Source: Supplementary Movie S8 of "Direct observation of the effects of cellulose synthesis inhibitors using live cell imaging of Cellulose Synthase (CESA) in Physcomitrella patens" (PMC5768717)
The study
The authors tag cellulose synthase proteins with a green fluorescent protein in the moss Physcomitrella patens, film them in tip-growing protonemal filament cells, and test two cellulose synthesis inhibitors, DCB and isoxaben.

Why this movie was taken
It is the representative isoxaben time-lapse for one of the two tagged proteins; matching control and DCB movies exist. The cell is a protonemal cell of a ppcesa8 knockout line expressing mEGFP-PpCESA8 from the rice Actin1 promoter, treated with 20 µM isoxaben; imaging began within 10 min of treatment. Single panel, greyscale: bright signal is mEGFP-PpCESA8, which can be in particles at the cell surface or in intracellular vesicles. Variable angle epifluorescence microscopy (100x TIRF objective), one frame every 2 s; the printed clock runs from 00:00 to 10:00 (min:s). A white bar is at top left; its length is not stated for the movie (the related figure's bars are 5 µm).

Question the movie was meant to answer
How do the mEGFP-PpCESA8 particles behave over time, and how many are at the cell surface, in an isoxaben-treated cell?

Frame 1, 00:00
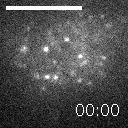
Cellulose synthases of the moss protonemal cell work at the plasma membrane, where, as known from other plants, CESA proteins assemble into rosette complexes. Each complex draws UDP-glucose from the cytoplasm and extrudes glucan chains that crystallise into a wall microfibril; with the fibril anchored in the wall, polymerisation is thought to push the complex through the membrane. Golgi bodies and vesicles deliver complexes, and endocytosis retrieves them. Here the only PpCESA8 is the mEGFP-tagged version, driven by a constitutive promoter, so the signal reports where the protein sits rather than the native gene's regulation. In Arabidopsis, isoxaben moves CESA complexes from the plasma membrane into small cytoplasmic compartments (PMC10656550, PMC6118223); the experiment asks whether moss PpCESA8 responds likewise.

Minutes into treatment, the cell still holds PpCESA8 in discrete particles: about five compact, bright ones, with a softer-edged one to their side and several fainter spots at or near the surface. The surrounding haze probably comes from protein deeper in the cytoplasm, fading where the curved cell leaves the illuminated layer. The brightest particles could be vesicles or clustered complexes, the faint ones single complexes; brightness alone cannot decide. The illuminated cortex has therefore not obviously been emptied of PpCESA8, but only movement and lifetime will distinguish synthesising complexes from vesicles.

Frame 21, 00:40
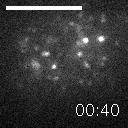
The cell is still trafficking PpCESA8, and passing compartments leave lasting particles behind. Large bright bodies visit the surface layer briefly: an elongated one is present at 00:06 but gone by 00:14, others appear at 00:20, and two dominate at 00:40. Such rapid turnover suits vesicles or Golgi-derived compartments carried through the cytoplasm on cytoskeletal tracks better than complexes drawn forward by glucan synthesis.

Two surface sites change their occupant. Left of centre, a second particle appears about 0.3 µm below the first at 00:04 (with a 5 µm bar); both are present until 00:16, and from 00:18 only the lower one is left. Below it, a broad, grainy patch, perhaps a Golgi body, arrives at 00:24, and a compact particle emerges at its edge. That particle shifts about 0.3 µm, stops by 00:28 close to where a faint spot had been, and brightens in place through 00:40. Exocytic delivery or docking of a vesicle would both look like this, although fusion with the membrane is not shown.

The pair along the lower edge stays close to its starting place through all 40 s, as expected of protein held at or near the membrane. Its fading at 00:40 may partly reflect display scaling to the brighter bodies. Isoxaben has not stopped PpCESA8 from reaching the cortex; whether any of these particles makes cellulose remains unresolved.

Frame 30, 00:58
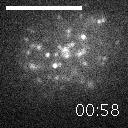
The cell keeps moving PpCESA8 through its cortex in bursts of a few seconds around more stationary particles. The two dominant bodies of 00:40 are gone from their places by 00:44. A compact signal then builds to a peak at 00:48 over the particle right of centre, and by 00:52 a broad, grainy patch has replaced it. At 00:56 an oval, grainy body lies toward the cell's middle, spreading into an irregular cluster by 00:58, when another bright body appears above it. These rapid changes in shape and place suggest a Golgi body or vesicle cluster gliding beneath the membrane, perhaps pausing there; delivery of complexes is possible but not shown.

Two bright particles left of centre and below it stay near their places throughout, so brightness alone does not mark a passing body. The pair along the lower edge is still traceable, supporting display scaling over loss at 00:40. At 00:58 a compact particle appears near the cell's upper right, beside a fainter one that was already there; it stands well above the background where nothing was detectable at 00:56, so it is a real arrival, whereas other faint spots may only have become visible through scaling. Isoxaben has stopped neither trafficking nor surface residence.

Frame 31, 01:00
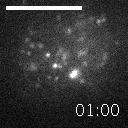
A large PpCESA8-rich compartment has entered the illuminated cortex within one 2 s interval: a broad, slightly elongated body, now the brightest in the cell, lies below and to the right of the two stationary bright particles, where only faint haze lay at 00:58. Over the same interval the central cluster has shrunk to a dim patch and the bright body above it has gone. The newcomer could be one of these carried along the cortex, or a different Golgi body or vesicle cluster rising from deeper cytoplasm; 2 s sampling cannot link them. Its size and abrupt arrival argue against a single synthase complex moved by glucan synthesis.

The cluster's dimming is probably more than display scaling, because the two stationary particles stay bright beside it. Those two, the faint neighbour of the lower one and the lower-edge pair all hold their places, so PpCESA8 residence near the surface persists a minute into the recording under isoxaben.

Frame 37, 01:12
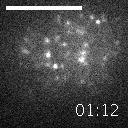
The bright PpCESA8-rich compartment pauses, then travels and changes shape. It holds its place until 01:04, shifts toward the cell's middle by 01:06 as a rounder body, and by 01:10 lies further up and right as an irregular body linked to smaller spots; by 01:12 only a dimmer, beaded cluster remains. Stop-and-go motion like this fits a Golgi body or vesicle cluster moving along cytoskeletal tracks, actin or microtubules; in moss, microtubules have been proposed as the main tracks for organelles (PMC3476433). The beading could mean fragmentation, or separate vesicles meeting it; 2 s sampling cannot decide.

The two stationary particles have barely moved, which fits tethering at the membrane, although 12 s is too short to detect slow, synthesis-driven motion. A third, near the cell's upper right, stays put and brightens relative to them, so display scaling alone does not explain it; it may have gained protein or moved closer to the illuminated layer. Of the lower-edge pair, only the right-hand particle is clear at 01:12. Isoxaben has not cleared the surface.

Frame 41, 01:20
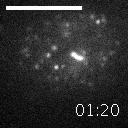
The PpCESA8-rich compartment stops travelling and reorganises almost in place. The beaded cluster of 01:12 becomes one round, bright body by 01:14, edges toward the cell's middle with a small companion at 01:16, lengthens at 01:18, and is a sharp, intense rod by 01:20. A Golgi stack turning edge-on beneath the membrane could look like this, as could vesicles converging in a row; the regrouping weakens the case for lasting fragmentation at 01:12.

Smaller PpCESA8 bodies still turn over within seconds: one above the left stationary particle brightens by 01:16 and is gone from its place by 01:18, when another appears closer to that particle, perhaps the same body displaced.

The left and upper-right particles hold position, but the lower one creeps slightly down and right over the 8 s. Because its neighbours do not shift with it, this hints at movement within the membrane, possibly synthesis-driven, though jitter is not excluded. General dimming at 01:20 probably reflects scaling to the rod, not isoxaben-induced loss.

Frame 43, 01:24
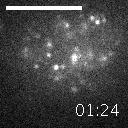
The PpCESA8-rich compartment turns and then loses its compact form, still without leaving its stopping place. Its long axis swings by roughly a right angle between 01:20 and 01:22, and by 01:24 it is a weaker, grainy, rounder body with faint spots beside it. A Golgi stack tumbling beneath the membrane, from edge-on towards face-on or slightly deeper, would explain this, but vesicles regrouping or dispersing would too. The smaller body above the left stationary particle stays put until 01:22; at 01:24 the signal lies further up and left, so it has either jumped or been replaced.

The left and lower particles hold position, and the lower one's earlier creep does not continue, which weakens the hint of synthesis-driven motion. As the compartment dims, these and other surface particles reappear clearly, supporting scaling rather than isoxaben-induced loss at 01:20. The upper-right particle's left neighbour brightens more than it does, so that one probably gained protein or moved closer to the surface.

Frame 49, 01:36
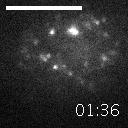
The PpCESA8-rich compartment leaves the illuminated cortex while the surface particles stay. It spreads into a broad, grainy patch at 01:26 and is only haze by 01:30, which fits a Golgi body sinking deeper, or vesicles dispersing. At 01:32 a large body appears near the cell's upper middle, brightens by 01:34 and lengthens by 01:36, when a compact one shows up to its left. These could be returning or different compartments; no continuous track links them to the first.

Smaller bodies also come and go: one above the left stationary particle flares at 01:28 and is gone at 01:30, and another arrives beside that particle at 01:34. This could be a vesicle docking, but delivery is not shown.

The upper-right particle's left neighbour fades by 01:30 and is lost by 01:32 while the particle itself stays bright, so this is real departure, perhaps by internalisation or sinking, rather than scaling. The left and lower particles show no sustained drift, so isoxaben has still not cleared the surface.

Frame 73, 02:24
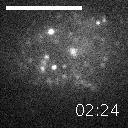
The cell now holds one large PpCESA8 body in place instead of passing it on. The compact body at 01:36 occupies the same spot through 02:24, changing from slightly elongated to rounder. It stands out more by 01:44 only because its large neighbour has gone: its own signal is highest at 01:36–01:38 and then levels off about a third lower, as when a vesicle comes close to the membrane and partly withdraws or releases some protein. It seems too bright for a single complex; a tethered vesicle or Golgi-derived compartment, or clustered complexes in the membrane, would fit. Its persistence shows that brightness and rapid turnover need not go together, but does not show insertion of new complexes.

Mobile traffic continues around it. Another bright body appears near the cell's middle at 01:52 and is absent at 02:00, a large one covers the left particle for a moment at 02:20, and a grainier one lies near the middle at 02:24. Spots along the lower edge also come and go.

The left and upper-right particles stay put. The lower particle shifts left by about 0.1 µm until 02:08 (with a 5 µm bar), then partly returns, which suggests confined wobble more than steady synthesis-driven travel. Isoxaben has still not cleared these resident particles by 02:24.

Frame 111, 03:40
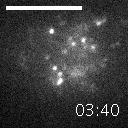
The cell adds PpCESA8 at a new pair of surface sites while its older ones hold. A grainy patch, perhaps a Golgi body, lingers near the lower edge at 03:04–03:12; at 03:14 two spots stand there, one of them below the lower particle. A second site appears between that spot and the lower particle at 03:18, and by 03:22 the first has become one intense body while the other transient spot fades. Both sites are still in place at 03:40, the intense one elongated. Arrival on the heels of a passing compartment suggests vesicles left behind to dock or to deliver complexes, but merging and insertion are not resolved.

The compact body near the upper left holds its place throughout, as do the lower and upper-right particles. These three shift only slightly and in similar directions, probably from sample drift, so steady synthesis-driven travel is still not evident. A diffuse signal appears against the compact body by 02:50 but is gone by 03:02, most simply a Golgi body or vesicle cluster passing beneath it. Three compact spots above and right of centre at 03:40 may be vesicles or new arrivals.

The left particle loses about half its signal between 02:30 and 03:18 while the lower one stays bright, so it has probably lost protein or sunk. With arrivals offsetting this, there is no general isoxaben-induced clearance so far.

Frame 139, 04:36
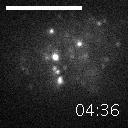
A mobile PpCESA8 body stops and becomes a lasting surface site. A compact body at 04:08–04:10 lies above and right of centre, moves about 0.5 µm toward the centre between 04:10 and 04:14 (with a 5 µm bar) at nearly constant brightness, and from then on stays put through 04:36 apart from a small adjustment by 04:24. At roughly 0.1 µm/s the approach is far faster than glucan synthesis, so a vesicle carried in by a motor and then tethered or docked is the likeliest reading; membrane insertion is not shown. Of the three spots right of centre at 03:40, none clearly holds its place.

The intense body below the lower particle remains; smaller spots flank it at 03:50 and 03:58 but have gone by 04:08, which could be vesicle traffic around a tethered compartment. Large compartments still come briefly. One swells just above the lower particle at 04:08 and is gone by 04:18; another, more compact, lies close by at 04:36.

The spot between the lower particle and intense body moves nearly 0.2 µm toward the particle between 04:18 and 04:22, then barely further. With the particle itself still, drift cannot explain this, but so brief a step suits a tethered vesicle better than steady synthesis. The left particle is faint yet persists, and the upper-left and upper-right ones remain, so isoxaben has still not cleared the surface.

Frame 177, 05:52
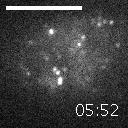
The cell's lasting PpCESA8 sites stay anchored while another wave of large compartments passes. The compact body above the lower particle is gone by 04:48, and grainy PpCESA8-rich patches stop at the settled body right of centre, beside it at 04:48 and overlapping it at 05:26. By 05:40 only haze with small spots remains. The settled body emerges with the same brightness relative to the intense lower body as before, so these visits left no detectable gain or loss of protein there. Both sites, and the upper-left one, dim by about a quarter together, which bleaching of protein that is not being exchanged would explain. A spot above the settled body at 05:52 could be newly arrived.

The upper-left particle, lower pair, intense body and settled body barely shift in 76 s, largely together. If the bar is 5 µm, complexes at typical Arabidopsis speeds (about 0.3 µm/min) would have travelled a visible few tenths of a micrometre. These residents are therefore probably not synthesising at that rate, whether inhibited by isoxaben or simply tethered vesicles or clusters. Near the upper-right particle, another spot settles from about 05:26, and the faint left particle persists: still no general clearance.

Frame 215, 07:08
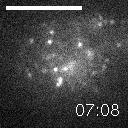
The cell is now turning over some of its long-lived PpCESA8 sites. At 06:20–06:22 a chain of spots over 2 µm long (with a 5 µm bar) lines up through the upper-left site, like several vesicles or a stretched compartment on one cytoskeletal track. The chain has broken up by 06:26; then a compact body builds up just below the upper-left site between 06:30 and 06:38 and stays through 07:08. This looks like cargo left by the passing chain, docking or being delivered, though fusion is not shown. The older upper-left body does not drop abruptly as this happens: it fades gradually, from brighter than the settled body to slightly fainter, so a clean split of one into two is unlikely.

The spot between the lower particle and intense body vanishes within one interval, between 06:54 and 06:56. Its neighbours stay bright, so this is a local departure, by uptake or by release of a tethered vesicle. A companion is first seen beside the intense body at 06:20 and remains, through docking or budding.

The spot above the settled body was gone by 06:04, making stable insertion unlikely. Other compartments still pass within seconds, and at 07:08 a trailing cloud overlaps the faint site right of the lower particle. Survivors shift slightly together, suggesting drift. Individual sites come and go, but isoxaben has not caused general clearance.

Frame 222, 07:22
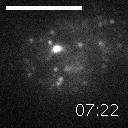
The cell brings PpCESA8-rich material up against one of its lasting sites in brief flashes. Below the compact upper-left body, a faint signal at 07:12 becomes a bright, compact body at 07:14, about 1 µm away (with a 5 µm bar), and loosens into a grainy patch nearer the site at 07:16. It tightens to a spot at 07:18 and loosens again at 07:20. By 07:22 an intense, slightly elongated body, by far the brightest in the cell, sits just below and to the right of the site. A Golgi body or vesicle cluster lingering there, repeatedly rising or turning into the illuminated layer, is plausible, but different compartments could have arrived within 2 s. Contact or delivery is not shown.

The central cloud also reshapes: it stretches into a band toward a bright body at 07:10, and that body is gone by 07:12. The settled body lengthens by 07:16 and is compact again at 07:18, probably a brief passing neighbour.

The compact body, settled body, lower particle and intense pair all keep their places and dim together at 07:22, as scaling to the newcomer predicts. Isoxaben has stopped neither trafficking nor surface residence.

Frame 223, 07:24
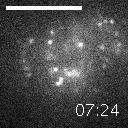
The PpCESA8-rich compartment leaves the upper-left site as abruptly as it came: the intense body of 07:22 is gone within one 2 s interval, leaving no comparably bright body nearby. Bleaching is unlikely because the resident particles remain, so it probably sank out of the illuminated layer or was carried off. A weak, grainy patch farther below the site could be the same compartment, deeper or turned, but the link is untracked. The visit leaves no new particle where the body sat, and the compact site stays put without clearly outshining the other residents, so the pause gives no evidence of delivery, although a few complexes could escape detection.

The central cloud shifts toward the lower edge and becomes a grainier, more compact patch, as a Golgi body or vesicle cluster regrouping would. The settled body, lower particle and intense pair stand out again in their former places, confirming that their dimming at 07:22 was scaling rather than isoxaben-induced loss.

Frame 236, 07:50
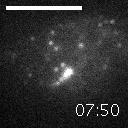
A PpCESA8-rich compartment travels across the cortex and ends as a new stationary particle. A grainy oval body beside the settled body at 07:32 shrinks to a rounder spot by 07:36 and moves steadily toward the lower particle, covering about 0.9 µm by 07:40 (with a 5 µm bar). It stops just above the lower particle at 07:40 and is still there at 07:50, moving no more than tracking scatter beside a passing bright body. At roughly 0.1 µm/s the approach is motor-driven transport rather than synthesis. The shrinking could be a Golgi body turning or sinking while it leaves a small compartment behind, as Golgi bodies in Arabidopsis leave CESA-containing compartments at microtubules (PMC10656550); insertion into the membrane is not shown.

Other traffic continues. The cloud near the lower edge tightens into a band by 07:28, then fades to haze by 07:42. Another small companion appears beside the upper-left body at 07:46. At 07:50 a large wedge, the brightest body of the interval, tapers across the intense pair, which was distinct at 07:46. A Golgi body or vesicle cluster drawn along a cytoskeletal track could look like this, though part of the taper may simply be the pair itself.

Resident sites dim together at 07:50, as scaling to the newcomer predicts, so there is still no sign of general isoxaben-induced clearance.

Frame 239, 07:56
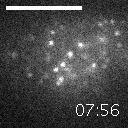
The PpCESA8-rich compartment breaks up or sinks beneath the membrane while the resident sites stay. By 07:52 the wedge has contracted against the companion above the lower particle, leaving the intense pair distinct where the taper lay, so much of that taper was probably the pair. A grainy bridge joins body and pair at 07:54, and by 07:56 only a faint patch remains, as expected of a Golgi body descending or a vesicle cluster dispersing.

At 07:56 a compact round body appears between that companion and the settled body, just as the upper-left body's companion disappears. Either that companion or a fragment of the compartment could have supplied it; both would need roughly 1 µm in 2 s if the bar is 5 µm, plausible for motor-driven transport but far too fast for synthesis.

The companion above the lower particle holds its place, so it could be docked, though insertion is unproven. The residents brighten together as the compartment fades, again indicating scaling rather than isoxaben-induced loss at 07:50.

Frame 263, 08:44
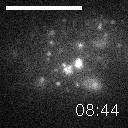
PpCESA8 exchanges at one long-lived site as traffic continues. Of the intense pair, the upper member, the body held below the lower particle for nearly five minutes, shifts slightly at 08:02–08:04, weakens and is lost by about 08:16, while its younger companion below stays anchored and bright. A large grainy body covers that area at 08:10–08:14, so the old site may have been taken up by a passing compartment, or a tethered vesicle released; retrieval itself is not shown. A spot farther right at 08:20 could be the departed body, but no track connects them.

A mobile vesicle-like body shows how traffic differs from residence. The compact body of 07:56 wanders between the settled body and the upper-left site in steps of up to about 0.5 µm per 2 s (with a 5 µm bar), and from 08:12 hovers beside the upper-left body, much as a companion did before 07:56; it may be the same one returning. The compact upper-left body keeps its signal through 08:44, similar to the settled body's, while the older, fainter site above it goes on fading.

At 08:44 a very bright compartment, a grainy cluster beside the lower particle's companion and a diffuse patch near the lower edge suggest Golgi bodies or vesicle clusters at different depths. The settled body and the pair's lower member persist, so isoxaben has caused no general clearance.

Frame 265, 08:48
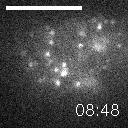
The cell draws a PpCESA8-rich compartment past particles that stay anchored. The very bright body of 08:44 is gone from its place by 08:46, when the neighbouring grainy cluster becomes a compact, intense mass with a short extension on the side the body had occupied. The two may have merged, or the body may have sunk or moved away, perhaps as the elongated spot that appears farther right and is gone by 08:48. The cluster itself shifts left and down by roughly 0.35 µm in 4 s (with a 5 µm bar) and shrinks, as expected of a Golgi body or vesicle cluster sliding and turning beneath the membrane, and far too fast for synthesis.

The lower particle's companion does not move with it, so it is probably tethered separately. The lower particle, settled body and pair's lower member also stay; a spot beside that last one at 08:46 is transient. Several fainter sites brighten together by 08:48, mostly through scaling, so isoxaben has still not cleared the surface.

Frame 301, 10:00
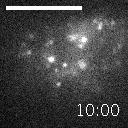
Ten minutes into the recording, the cell still combines rapid PpCESA8 traffic with long-lived surface sites. A curved cluster left of the upper-left site at 09:00 is gone by 09:12, and an elongated compartment covers that site at 09:24. Below it, large bodies flash up at 09:36, 09:48, 09:52–09:56 and 10:00, mostly for one or two frames and at slightly different places, so this is a spot visited repeatedly by Golgi bodies or vesicle clusters rather than one creeping body. Another bright compact body halts near the cell's centre from 08:52 to 09:16 and then breaks into faint spots: stopping does not always produce a lasting site.

A bright particle arrives beside the settled body at 08:52, adjusts its place within seconds and remains to the end. The lower particle's companion keeps its place and brightness, while the lower particle itself fades, through loss, sinking or bleaching. A lower-edge spot is lost by 09:36, and a long-standing faint particle toward the right edge fades below detection.

Gains alongside losses argue against general clearance within ten minutes. The longest-lived particles, corrected for shared drift, have moved at no more than about 0.02 µm/min, whereas in the matching untreated cell most lasting particles glide at about 0.3 µm/min. That contrast fits stalled synthesis under isoxaben, though it compares single cells and some of these sites may be tethered vesicles.

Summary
PpCESA8 cycles between mobile intracellular compartments and sites at or near the plasma membrane, where cellulose synthases work. Throughout the isoxaben-treated recording, large PpCESA8-rich bodies enter and leave the cortex, often within 2–20 s: one arrives at 01:00, stops and turns as a rod at 01:20, and is haze by 01:30; others flash by at 07:22 and 07:50. The rod, about 1.0 by 0.4 µm if the bar is 5 µm, resembles the thin ellipses of Golgi stacks seen edge-on in this moss (PMC3476433). Which cytoskeletal tracks carry them is not shown.

Other sites last for minutes: the lower particle from 00:28 to the end, the upper-right one from 00:58, an upper-left body from 01:36, an intense body from 03:14 to about 08:14, and one right of centre from 04:14 to the end. Several begin as traffic that stops: a particle emerges beside a grainy body (00:24–00:28), a moving body halts (04:10–04:14), and a compartment shrinks, travels 0.9 µm and settles (07:32–07:40). Losses also occur, abruptly at 06:56 and over seconds at 08:02–08:16. Many long residents dim slowly, probably in part by bleaching. Membrane insertion, uptake and cellulose synthesis were not directly shown.

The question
Largely answered for behaviour, less so for number. Two behaviours are clear: transient or stop-and-go bodies moving at about 0.1 µm/s or more, and sites that stay for minutes. After correction for a shared drift of roughly 0.25 µm, nine long-lived particles move at about 0.002–0.02 µm/min. The same tracking of the matching untreated movie finds lasting particles gliding along extended paths in many directions at a median of about 0.28 µm/min, three quarters of them above 0.2 µm/min; in this cell none of the lasting tracks reach that. The DCB movie also shows nearly immobile particles. The particles present under isoxaben therefore do not show the movement that accompanies synthesis.

Automatic detection finds about 15–18 spots per frame, roughly 0.6–0.7 per µm² of visible cortex, of which five to ten are bright. Those lasting at least 30 s number about 0.5 per µm² in both the first and last two minutes, so there is no progressive clearance. The control cell gives about 0.55–0.8 per µm², somewhat more, but the difference depends on where the cell edge is drawn, and each movie is one cell. Because imaging began within 10 min of treatment, an earlier partial loss cannot be excluded, and vesicles cannot be told from membrane complexes.

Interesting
First, PpCESA8 remains at the cortex but stands still, while Arabidopsis CESA is removed from the membrane into small compartments by isoxaben (PMC10656550). The still particles could be stalled complexes or such compartments held beneath the membrane. I am confident they are immobile compared with the control, unsure what they are. Membrane and microtubule markers, and washout of the drug, would test this.

Second, new lasting sites form during treatment (00:28, 04:14, 06:38, 07:40), each after a compartment stops or passes. This suggests that delivery toward the surface continues when synthesis-like movement has ceased. Confidence is fairly high that arrivals are real, moderate that they are deliveries. Golgi and exocyst markers with faster sampling would help.

Third, some sites end abruptly: the spot lost at 06:54–06:56, and the intense body lost while a large compartment covers it (08:10–08:14). Uptake, vesicle release or chance overlap are possible; I am sure of the losses, not the mechanism. Photoconvertible PpCESA8 and an endocytic marker could distinguish these.

